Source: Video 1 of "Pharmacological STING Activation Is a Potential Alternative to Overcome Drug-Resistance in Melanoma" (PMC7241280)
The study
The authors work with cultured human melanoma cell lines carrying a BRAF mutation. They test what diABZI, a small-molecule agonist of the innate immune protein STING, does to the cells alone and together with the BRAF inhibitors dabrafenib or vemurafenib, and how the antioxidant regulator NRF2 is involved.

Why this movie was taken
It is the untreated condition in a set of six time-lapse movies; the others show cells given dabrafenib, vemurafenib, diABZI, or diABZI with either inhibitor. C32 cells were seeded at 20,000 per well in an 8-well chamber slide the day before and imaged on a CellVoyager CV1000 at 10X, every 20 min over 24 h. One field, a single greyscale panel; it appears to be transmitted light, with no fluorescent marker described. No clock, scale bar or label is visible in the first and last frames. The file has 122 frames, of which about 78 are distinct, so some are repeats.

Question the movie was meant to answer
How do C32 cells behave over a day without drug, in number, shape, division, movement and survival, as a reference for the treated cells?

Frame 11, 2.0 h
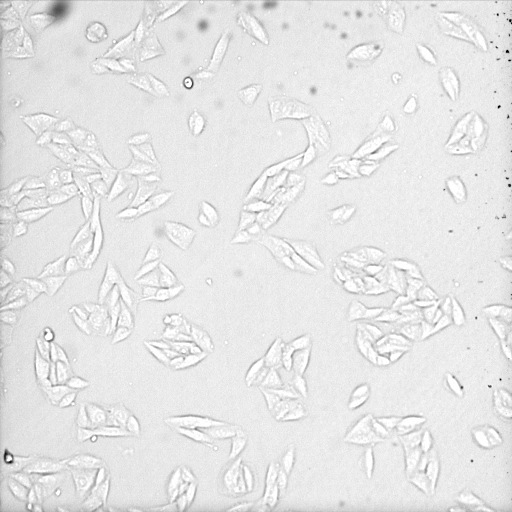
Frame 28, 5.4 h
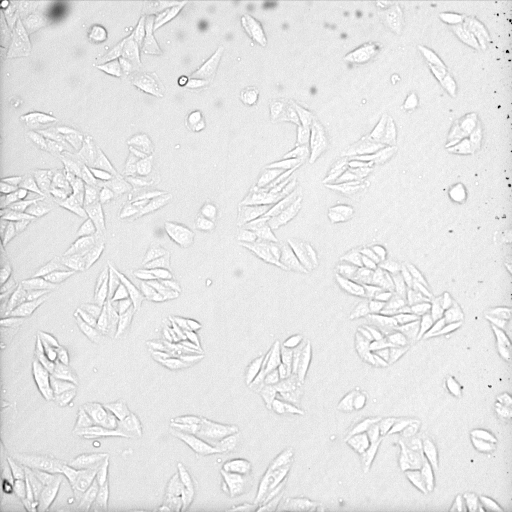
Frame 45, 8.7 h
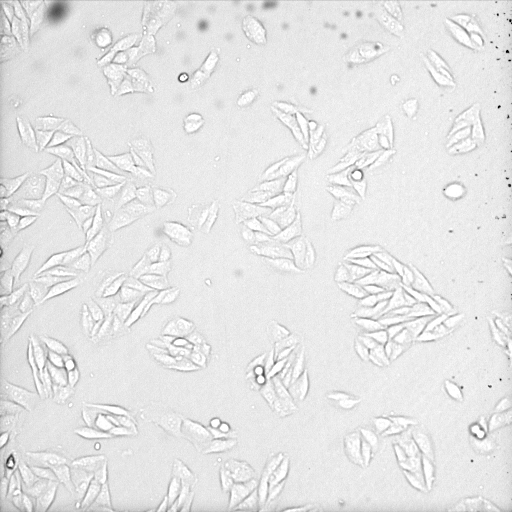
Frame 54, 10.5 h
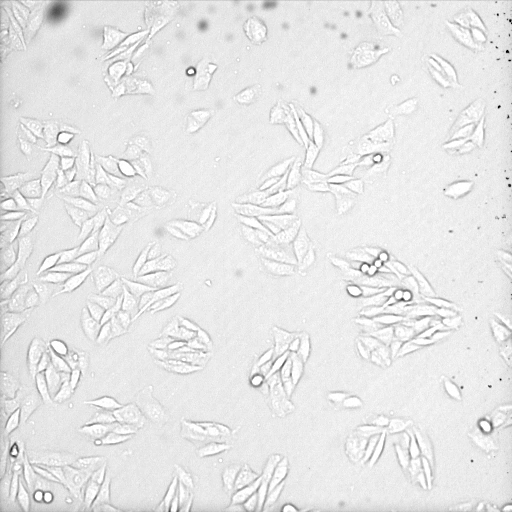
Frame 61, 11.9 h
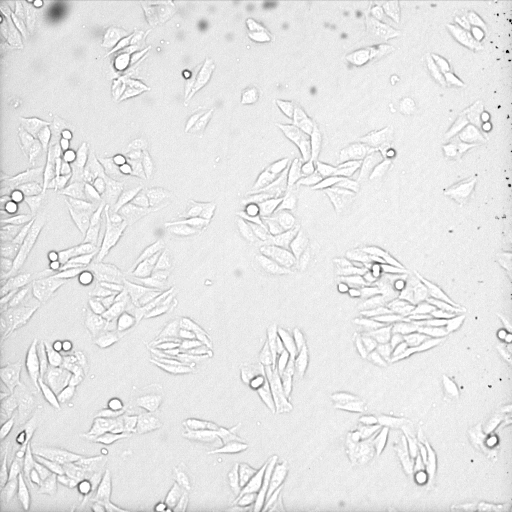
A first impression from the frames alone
Culture-wide shape switch at about 9.5-12 h coincides with the start of the mitotic wave. Several isolated cells that are polygons or short spindles at 0 h become rounded discs by about 4-6 h without dividing. Between about 9.5 and 12 h many lengthen or flatten again. The far-left compact body disappears as a sphere at the same time, left-hand islands become looser, and division rises steeply. The notes treated long-rounded cells as individual oddities; their shared recovery suggests a common cause. Temperature, pH, medium change or stage transfer may have lowered adhesion and delayed mitotic entry together, which would make the first 10 h a recovery period. Autocrine conditioning or release from a partly shared cycle delay are alternatives. This affects how early time points in the drug movies can be read. The coincidence is visible; the common cause is a guess.

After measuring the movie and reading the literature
Division wave is real; shared shape switch unproven
In one field of untreated melanoma cells division is rare for about ten hours and then rises sharply, as it does in the one dabrafenib field, while the roundest moments of the few single cells that could be followed are spread over many hours and show no shared switch.

Needed tests that could not be run: a culture settled on the stage before filming, a temperature and pH record, and a cell-cycle marker. The cause therefore stays untested. The shape test was run, on few cells.

The first reader proposed that isolated C32 cells round up and re-spread together at 9.5-12 h, just as division takes off, from one cause.

The division part holds in 2 of 2 fields where it could be scored. Untreated cells show 0-3 bright round cells per frame for 7 h, then 11 at 10.7 h, 20 at 12.9 h and 34 at 18.2 h. A broken-line fit turns at 9.7 h (9.3-10.0 h) in both the untreated and the dabrafenib field. Fixed debris does not drift, and daughters are seen separating. Equal timing suggests shared slide history; that is inference.

The shape part is only partly true. Of five untreated units with all three time windows, two round and then lengthen and three do not. A further cell, on the right, is a disc at 5.8 h but is already lengthening by 7-8 h. In eight untreated units the roundest moments run from 1.5 to 13.5 h, with no significant fall or recovery. Covered area turns at 3.0 h untreated and 4.3 h with dabrafenib, five to seven hours before the wave. A left-border sphere that vanishes is an ordinary division.

Some measurements lean the other way. Pooled untreated elongation dips at 5.4 h and is back by 8.1 h, though it falls again near 12 h. In dabrafenib, ten of twelve minima come by 7.5 h, the median changes go in the predicted direction (p=0.13 and 0.23), and the dark-edge fraction turns at 9.0 h, partly because it includes mitotic rims. A loose early rounding is thus possible. A joint release with division at 9.5-12 h is not supported.

The first ten hours are a low-division period in these two fields. Replating the day before or handling at time zero could explain it; with about three round cells at 0-1 h, I cannot say whether division was stopped or was already low. The other four movies cannot test the wave; in dabrafenib plus diABZI the rise at 9-11 h is mostly dying cells.

The passages read give no division timing or equilibration. Fig 4 shows stills and an end count; Fig S3a plots the steeper untreated rise after 12 h. Searches gave related abstracts only, and none was opened, so novelty is weakly tested. The result is a caution about early time points, not new biology.

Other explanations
All causes are inference; none was tested.
1. Plating alignment (seeded the day before): predicts equal onset in sister wells without shape change. For: 2 of 2 scorable fields agree. Against: no plating history or cycle marker. About 0.45.
2. Time-zero handling delays mitotic entry: for, retracted spiky outlines at 0 h that smooth within about 0.6-2 h, and about 1 new round cell/h from 1 to 7 h; against, area turns at 3-4 h, and only about 3 round cells at 0-1 h, too few to show that division was running and then stopped. About 0.3; may act with 1.
3. First reader's single cause releasing adhesion and division together: for, pooled AR dip at 5.4 h, dabrafenib minima mostly by 7.5 h; against, 3 of 8 untreated minima fall at or after 11.5 h, area recovers from 3 h, no significant paired change. About 0.15.
4. Autocrine conditioning: the less covered dabrafenib field (0.27 v 0.34 of area at 9 h) has the same onset, weak evidence against. About 0.07.
5. Imaging artefact: excluded for the wave by steady debris and divisions seen directly. Below 0.03.
6. Light damage: does not predict few divisions first and many later; could lengthen later mitoses (standing/new ratio 0.9-1.8 h early, 2.4 h at 16-20 h, roughly measured).

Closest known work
No literature paper besides the source (PMC7241280, read in part) was opened: the one attempt, PMC12738901, failed because calls ran out. So novelty was not properly tested; the following are search abstracts only.
PMC12738901 (PhotoFiTT), not opened: label-free mitotic timing as a stress readout; differs in controlled light exposure.
PMC10620154, not opened: light prolongs mitosis; concerns duration, not a quiet first ten hours.
PMC8718804, not opened: light and PC3 motility; mitotic delay not a sensitive marker.
PMC6374402, not opened: p38 prolongs G2 under stress in fly tissue; possible mechanism only.
Left as new: only this case, the time of the wave in these two C32 fields. That replating or handling can delay and partly align division is established knowledge, not tested here.

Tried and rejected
A first round-object detector also fired inside islands; replaced by a dark-ring rule. Pooled AR per frame (dip at 5.4 h) is reported but not relied on, because cells join, divide and leave the set; per-unit tracks were used. Frame-to-frame correlation gave no usable hinge (2-13 h). The script with optical flow gave no output. Dark-ring counts in dabrafenib+diABZI rise at 9-11 h, but close up these are mostly blebbing, shrinking cells, so not counted as a repeat. 'Islands become looser' was not supported: whole-field outline roughness falls steadily; left-hand islands were not measured alone. Vemurafenib+diABZI was viewed but not scored for mitosis.

